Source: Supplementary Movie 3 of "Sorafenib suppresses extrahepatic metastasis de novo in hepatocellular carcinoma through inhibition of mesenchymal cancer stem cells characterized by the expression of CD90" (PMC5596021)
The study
The authors compare human liver cancer cells carrying the epithelial marker EpCAM with cells carrying the mesenchymal marker CD90, and test how sorafenib, a multiple-receptor tyrosine kinase inhibitor, acts on each type and on communication between them.

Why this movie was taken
It is the drug-treated half of a pair of wound healing assays; the other movie has vehicle only (0.1% DMSO). HuH7 cells (EpCAM+) are labelled with the lipophilic dye DiO, shown green; HLF cells (CD90+) are labelled with DiD, shown blue. The dyes mark which line a cell belongs to and do not report signalling. Single panel: blue cells on the left, green on the right, with a gap left by removing a silicone insert. Medium with sorafenib (2.5 µM in the methods, 5 µM in the movie legend) was added just before imaging. Spinning disk time-lapse at 37 °C over 72 h; frame interval and scale not given, no clock in the frames.

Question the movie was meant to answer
How do the two cell populations behave, in movement and in number, when cultured facing each other in the presence of sorafenib?

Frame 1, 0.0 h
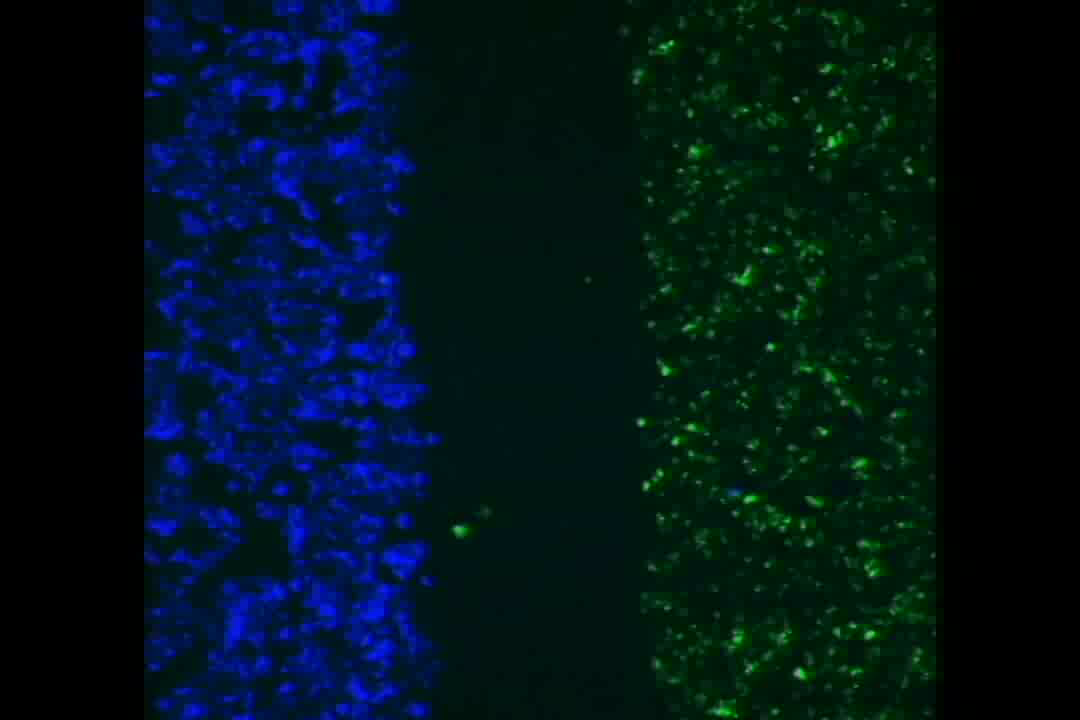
Two human liver cancer lines face each other across a cell-free strip. HLF cells, CD90+ and mesenchymal, carry DiD, while HuH7 cells, EpCAM+ and epithelial, carry DiO. In other systems, removing a barrier frees edge cells from contact on one side, so they extend actin-driven lamellipodia into the space. Mesenchymal cells tend to advance loosely or singly, epithelial cells as a cohesive sheet, with division adding cells behind. Growth factor signalling supports both processes, and secreted factors could let each line influence the other. Sorafenib inhibits RAF kinases and receptors such as VEGFR and PDGFR, so the test is whether each population still advances and maintains its numbers.

At this starting point neither population has invaded. The HLF cells form a dense patchwork with small unlabelled spaces and a slightly ragged front, where a few cells project forward. The HuH7 cells hold the opposite bank, their DiO mostly in scattered puncta, probably dye taken into endosomes or unevenly loaded, so the dark areas between puncta need not be empty. A few DiO-positive objects near the HLF front are probably stray HuH7 cells or debris left at insert removal, not migrants. Because both dyes dilute with division, brightness alone will not count cells.

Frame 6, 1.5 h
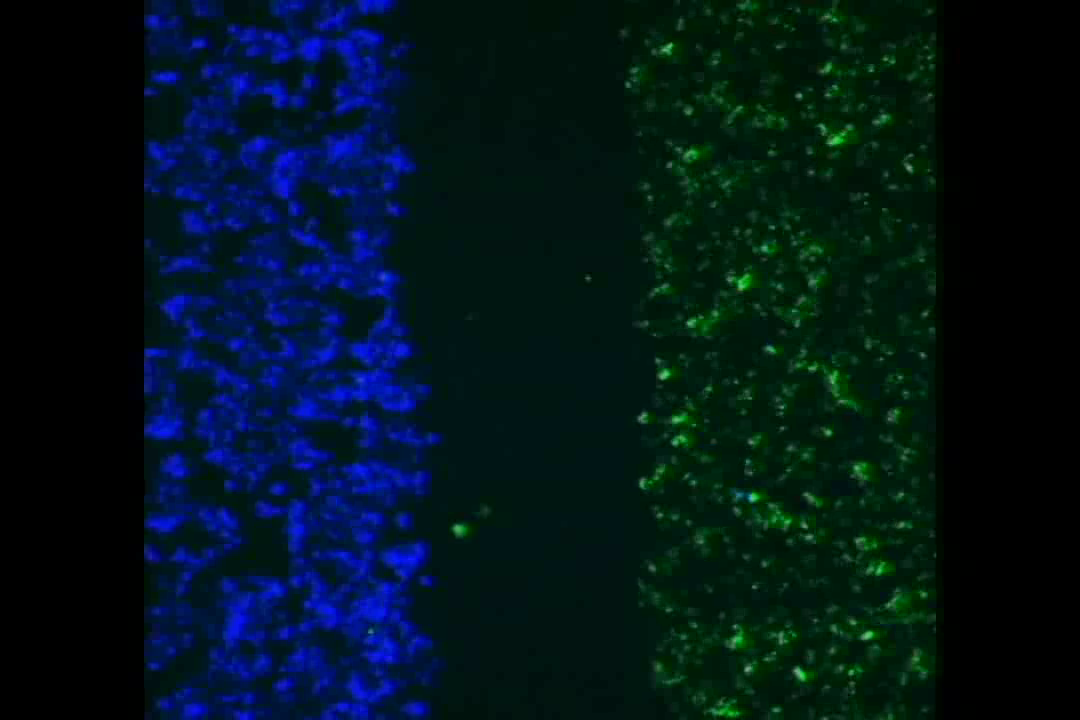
Neither population has begun to close the gap. The HLF front keeps the same outline, with the same projecting cells and the same unlabelled spaces behind it, and the HuH7 edge has moved no more than the dye pattern fluctuates. This does not yet show that sorafenib blocks migration. In other wound assays, cells often need an hour or more to polarise and build new adhesions after a barrier is lifted, and thin lamellipodia could be missed when the dye sits mainly in the cell body.

Inside the HuH7 sheet, DiO puncta have shifted slightly and some look brighter, probably from vesicle traffic and small cell movements, though a focus change could contribute. Neither population shows obvious loss of cells, so there is no early mass detachment or death. The DiO-positive object near the HLF front stays put, which fits a stray attached cell or debris better than a migrating HuH7 cell.

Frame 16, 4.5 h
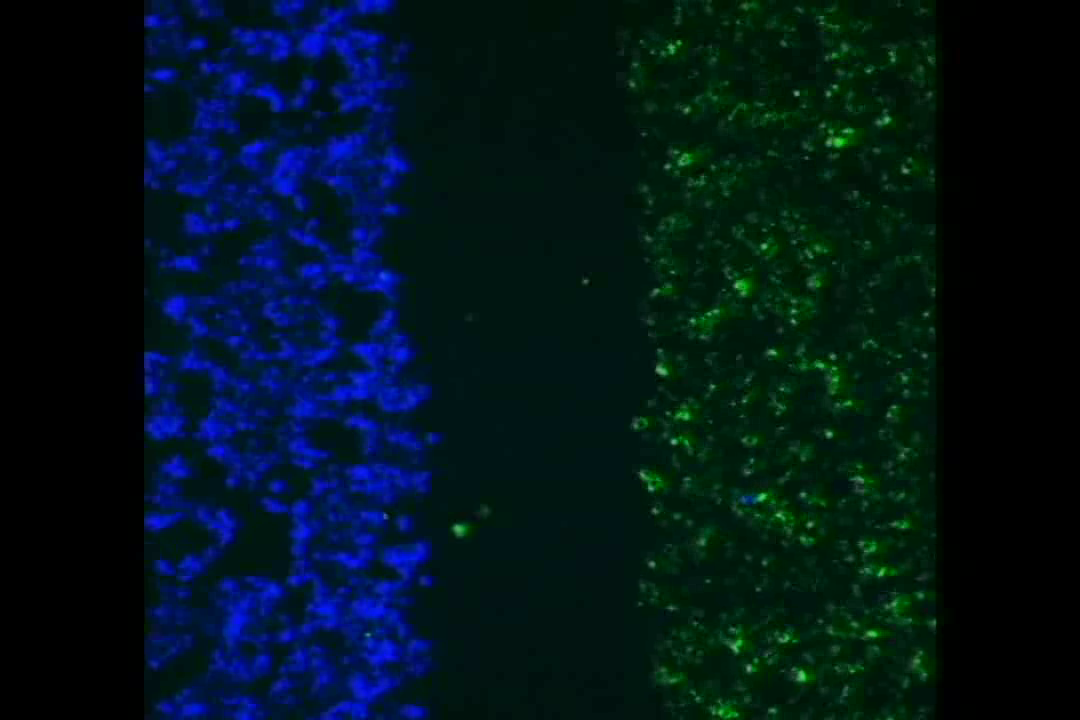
Neither population has entered the strip, but the HLF cells are active: they are drawing in, not spreading out. At the front, the foremost DiD-positive body, joined to its neighbour by a labelled bridge until about 3 h, is losing that link as the neighbour pulls back. It could be a small cell or a piece left at the tip of a retracting one. Three more hours without advance prove little about the drug, since early in the vehicle movie the HLF front also gains only about 1% of the gap. What differs is the layer behind it, which fills in with vehicle and opens here.

Behind the front, the HLF spaces have widened, with unlabelled area up by roughly an eighth since 1.5 h and DiD concentrated in the strands around them. Cells are probably retracting thin margins or pulling together, perhaps because reduced RAF and receptor signalling weakens spreading, though the movie reports no signalling and does not show cell loss. HuH7 puncta also rearrange without moving the sheet's edge outward, consistent with vesicle traffic and cell jostling. A small DiD-positive object persists within the HuH7 sheet, perhaps a stray HLF cell or fragment.

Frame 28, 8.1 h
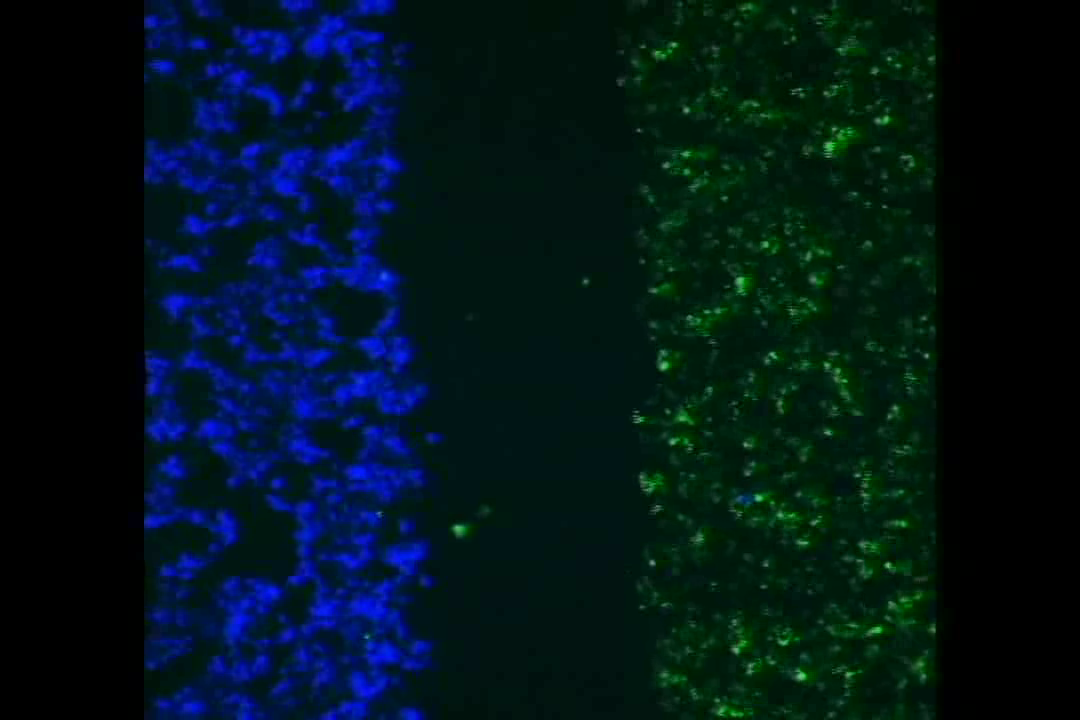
HLF cells keep pulling in while neither population enters the strip. The DiD bridge behind the foremost HLF body gives way, leaving it isolated ahead of a neighbour that has withdrawn. It has not crawled forward, so it is no sign of migration. The HuH7 edge shows no outward movement beyond its usual fluctuation. Neither line shows a clear gain or loss of cells. A still front at this age is not by itself a drug effect, because the vehicle-treated fronts have also barely advanced at this stage.

Within the HLF layer, the spaces widen again, by about a tenth in total area, and a large one just behind the front has expanded against the cells around it. Meanwhile the brightest DiD strands neither shrink nor dim. Bleaching or a general loss of dye would have weakened those strands too, so cells drawing in their thin margins and becoming more compact is the better reading. In the vehicle movie the corresponding spaces shrink, so the opening probably reflects treatment rather than insert removal. HuH7 puncta keep rearranging about as much as before, and the striping across some of them is a video artefact rather than a change in the cells.

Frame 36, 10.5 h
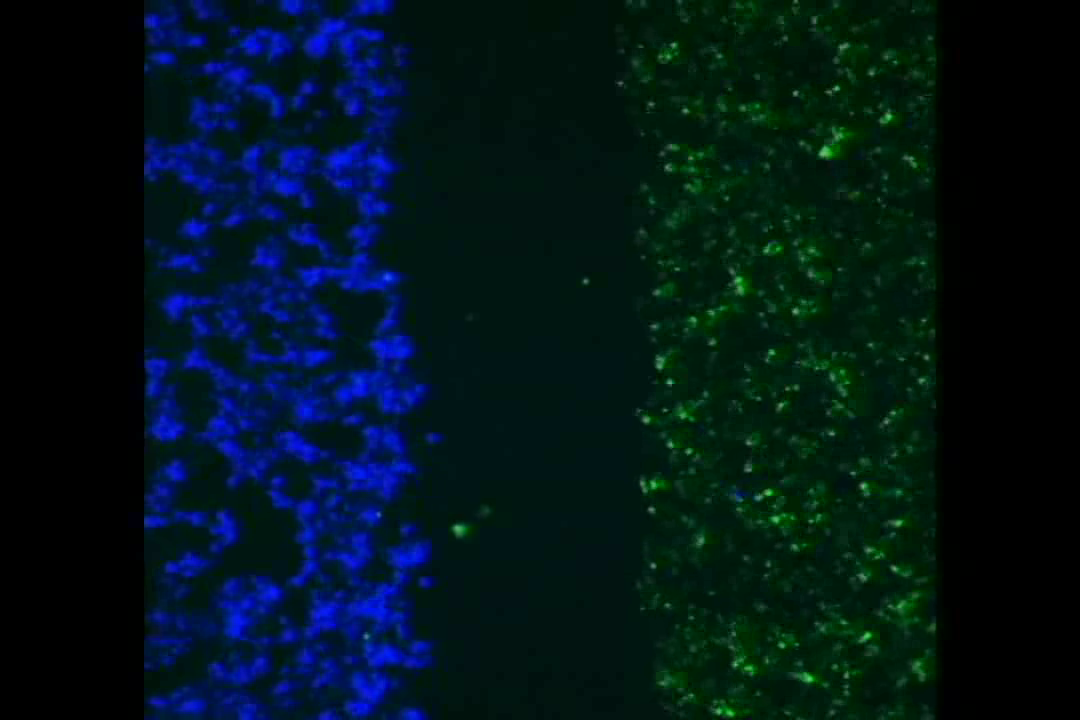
Part of the HLF front now retracts. Just behind the isolated foremost body, a short stretch of cells withdraws by close to a tenth of the gap, and the large space behind the front merges with a neighbouring one as the cells between them compact. The isolated body itself does not move. These cells are therefore not inert: over this interval the HLF pattern changes almost as much as it does with vehicle, but towards contraction and open space rather than spreading. Weakened protrusion with contraction left unopposed, perhaps from RAF or receptor inhibition by sorafenib, could explain this. So could stressed cells rounding up while still attached, since DiD does not report viability.

The unlabelled area of the HLF layer grows again, by about 8%, with the bright strands still undimmed. The HuH7 sheet keeps its edge while its DiO puncta continue to rearrange, probably by vesicle traffic or local jostling. The small DiD-positive object among the HuH7 cells has dimmed, perhaps through dye loss or a focus change. Neither line shows a clear change in number.

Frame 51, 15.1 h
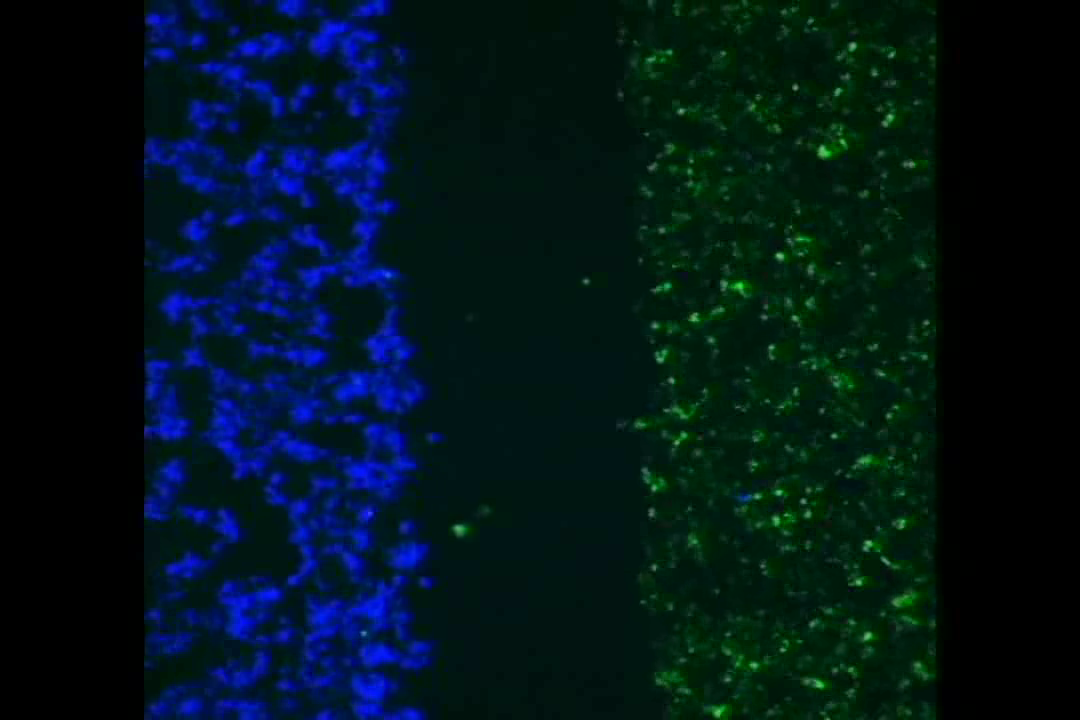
A HuH7 cell at the edge has probably begun to reach into the strip, the first outward move by either line. Near the middle of the HuH7 front, a small DiO-positive extension appears by about 13.6 h and lengthens, its tip gaining roughly 6% of the gap between 12.7 and 15.1 h, with faint puncta ahead of the neighbouring edge. It could be a protrusion carrying labelled vesicles or a single cell edging out, since DiO does not outline the membrane well enough to tell. The rest of the sheet holds its line, so this is not collective advance. If it is a protrusion, sorafenib has not abolished HuH7 motility.

The HLF front gains no ground, and the isolated body ahead of it stays put. Some DiD-bright clusters inside the layer have thinned and separated, and open space still grows, but by only about 5%, so the retraction is slowing. It has not produced clear cell loss. The DiD-positive object among the HuH7 cells has brightened again, which makes dye loss an unlikely cause of its earlier dimming.

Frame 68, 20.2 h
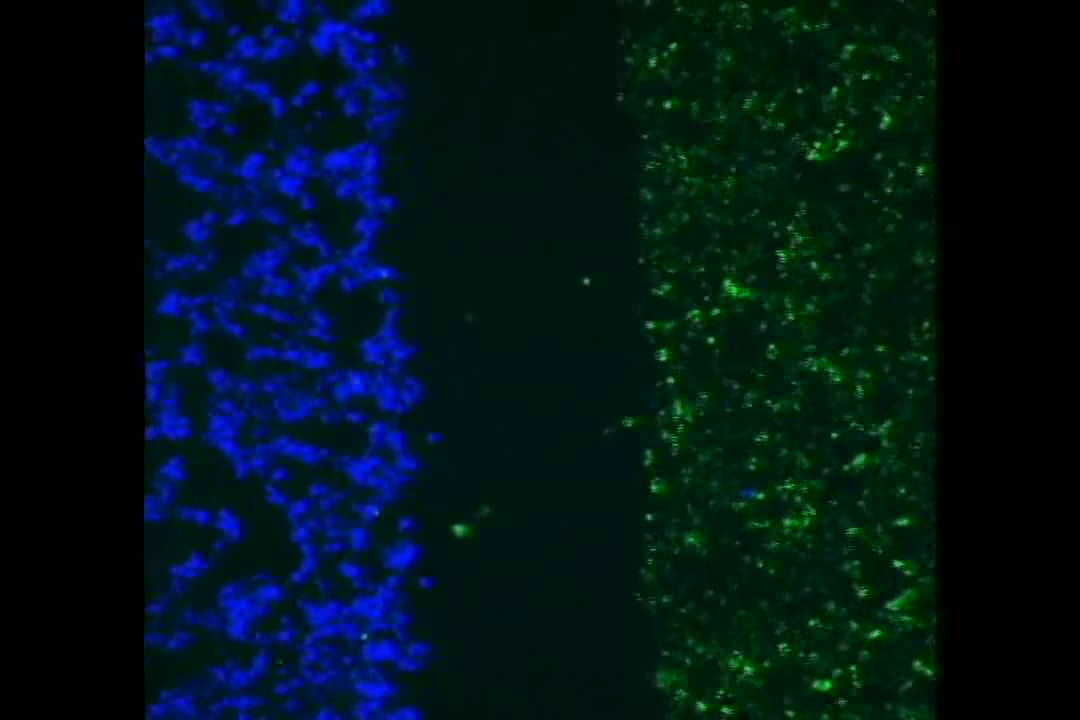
A HuH7 cell near the middle of the edge is pushing into the strip in steps, which strengthens the earlier reading of real protrusion. Its leading DiO spot advances by about a twentieth of the gap, reaching its farthest point by about 18 h and then stopping, while the brighter punctum behind it catches up by a similar amount until about 19.6 h. Tip first and body second is what a crawling cell would do, so a cell edging forward is now more likely than vesicles shuttling inside a fixed extension, though its outline and its link to the sheet cannot be seen. Some actin-based protrusion and adhesion turnover probably persist under sorafenib. The neighbouring HuH7 cells largely hold their line, so this cell is not leading a collective advance.

The HLF front remains in place and its internal spaces have almost stopped widening. A few clusters still change shape slightly, without clear cell loss, so the retraction of the first 15 h is giving way to a quieter state. The DiO-positive objects in the strip also stay still, so they are not migrating HuH7 cells.

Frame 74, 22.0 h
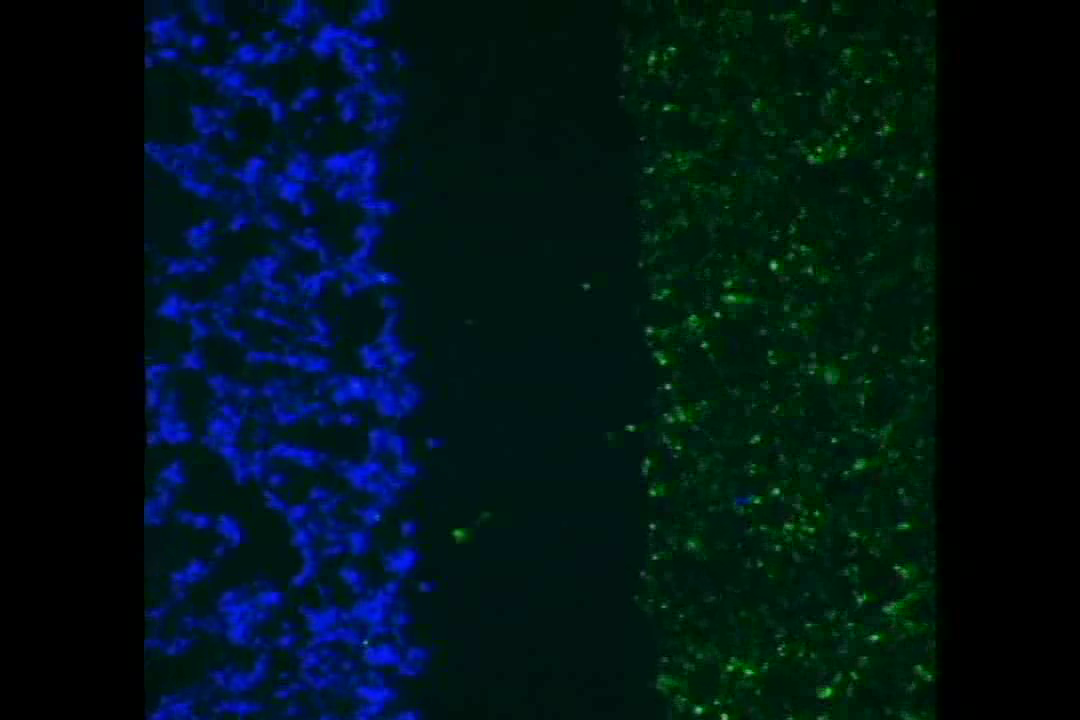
Neither population has gained ground in these two hours, and the HuH7 cell that was edging into the strip has paused. The whole field, including the stationary DiO-positive objects in the gap, shifts together late in the interval. Measured against those objects, the cell's leading and trailing DiO puncta make no clear advance. Its movement is therefore intermittent, probably because protrusion and adhesion turnover alternate with stalls, as crawling cells often do. Its HuH7 neighbours and the foremost HLF cells also keep their places.

Many HLF clusters look thinner and the HuH7 puncta dimmer, but both change abruptly, along with the field shift. A small focus change explains this step better than simultaneous retraction or dye loss in two different lines. It does not undo the earlier case for HLF retraction, which built up gradually over some 15 h in a steady field while the bright strands kept their strength. The abrupt update also suggests coarse sampling, so brief protrusions could be missed. Neither line shows a clear gain or loss of cells.

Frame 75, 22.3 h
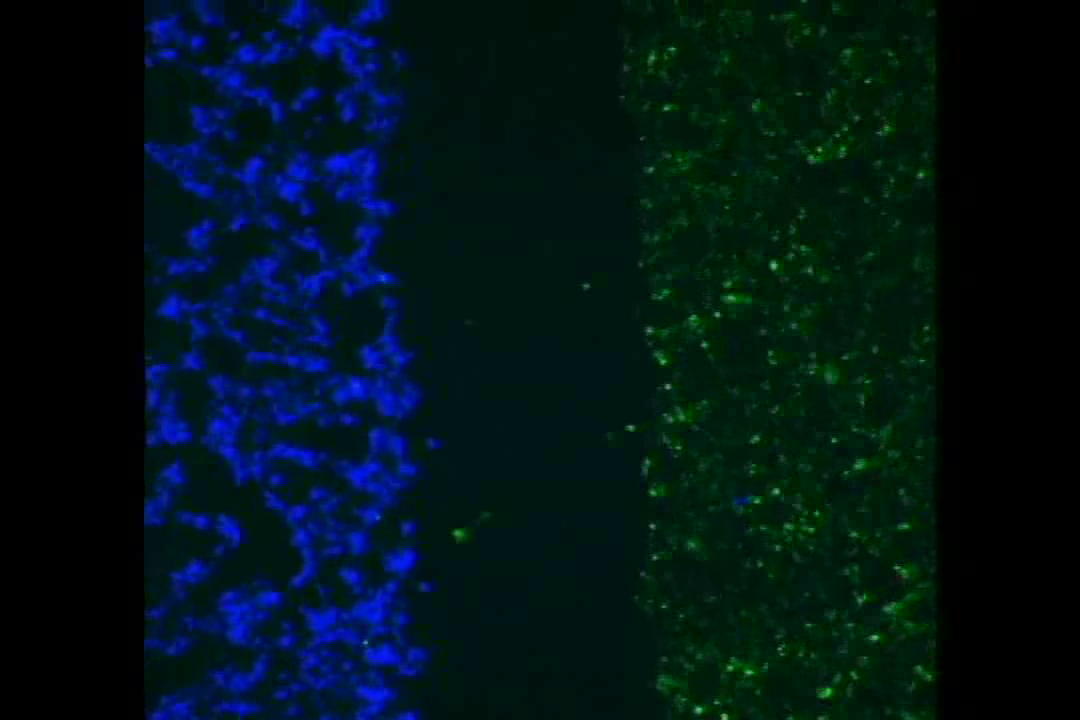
Neither population visibly changed in these roughly twenty minutes. The foremost HLF cells, the strands behind them and the HuH7 edge all keep their places, and no cell is gained or lost. This says little about motility: even at its earlier pace, the HuH7 cell edging into the strip would have advanced only about a third of a percent of the gap, too little to see here. Its unchanged leading and trailing DiO puncta therefore neither confirm nor end the pause I described. The two frames may even show much the same acquisition, given the coarse sampling suspected earlier.

The thinner look of the HLF clusters persists without progressing. Ongoing retraction could be too slow to show over so short a time, so this does not separate it from a lasting focus change.

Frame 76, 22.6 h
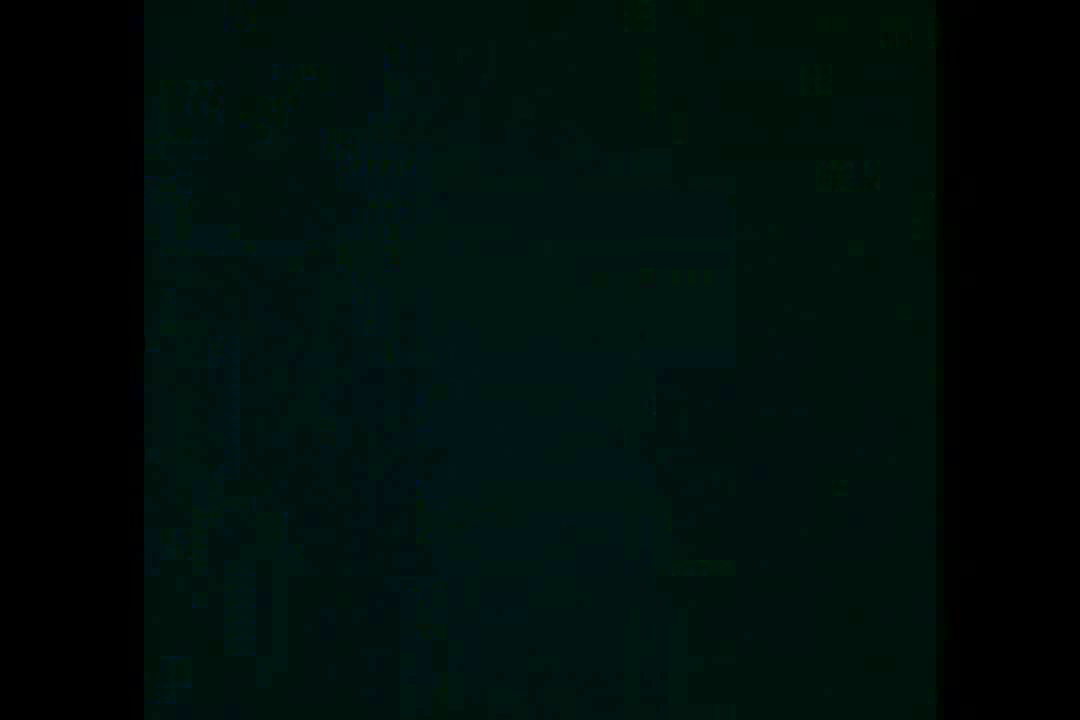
Neither population can be followed at this moment, because DiD in the HLF cells, DiO in the HuH7 cells and the stray DiO-positive objects in the strip all vanish together within about twenty minutes. Cell death or detachment is a poor explanation. Two different lines would have to be lost at once across the whole field, and these lipophilic dyes usually stay with membranes and debris even when cells die. Sorafenib acting on kinases would not erase both labels either. A blank or unlit frame is far more likely, and the faint blocky remnants are compression residue, not surviving cells.

The state at 22.3 h therefore remains the last usable evidence: a still HLF front and one HuH7 cell paused in the strip. Following so soon after the abrupt field shift, this dropout makes an imaging disturbance a somewhat stronger explanation for the thinner HLF clusters. Whether the cells reappear in the same places will test this reading.

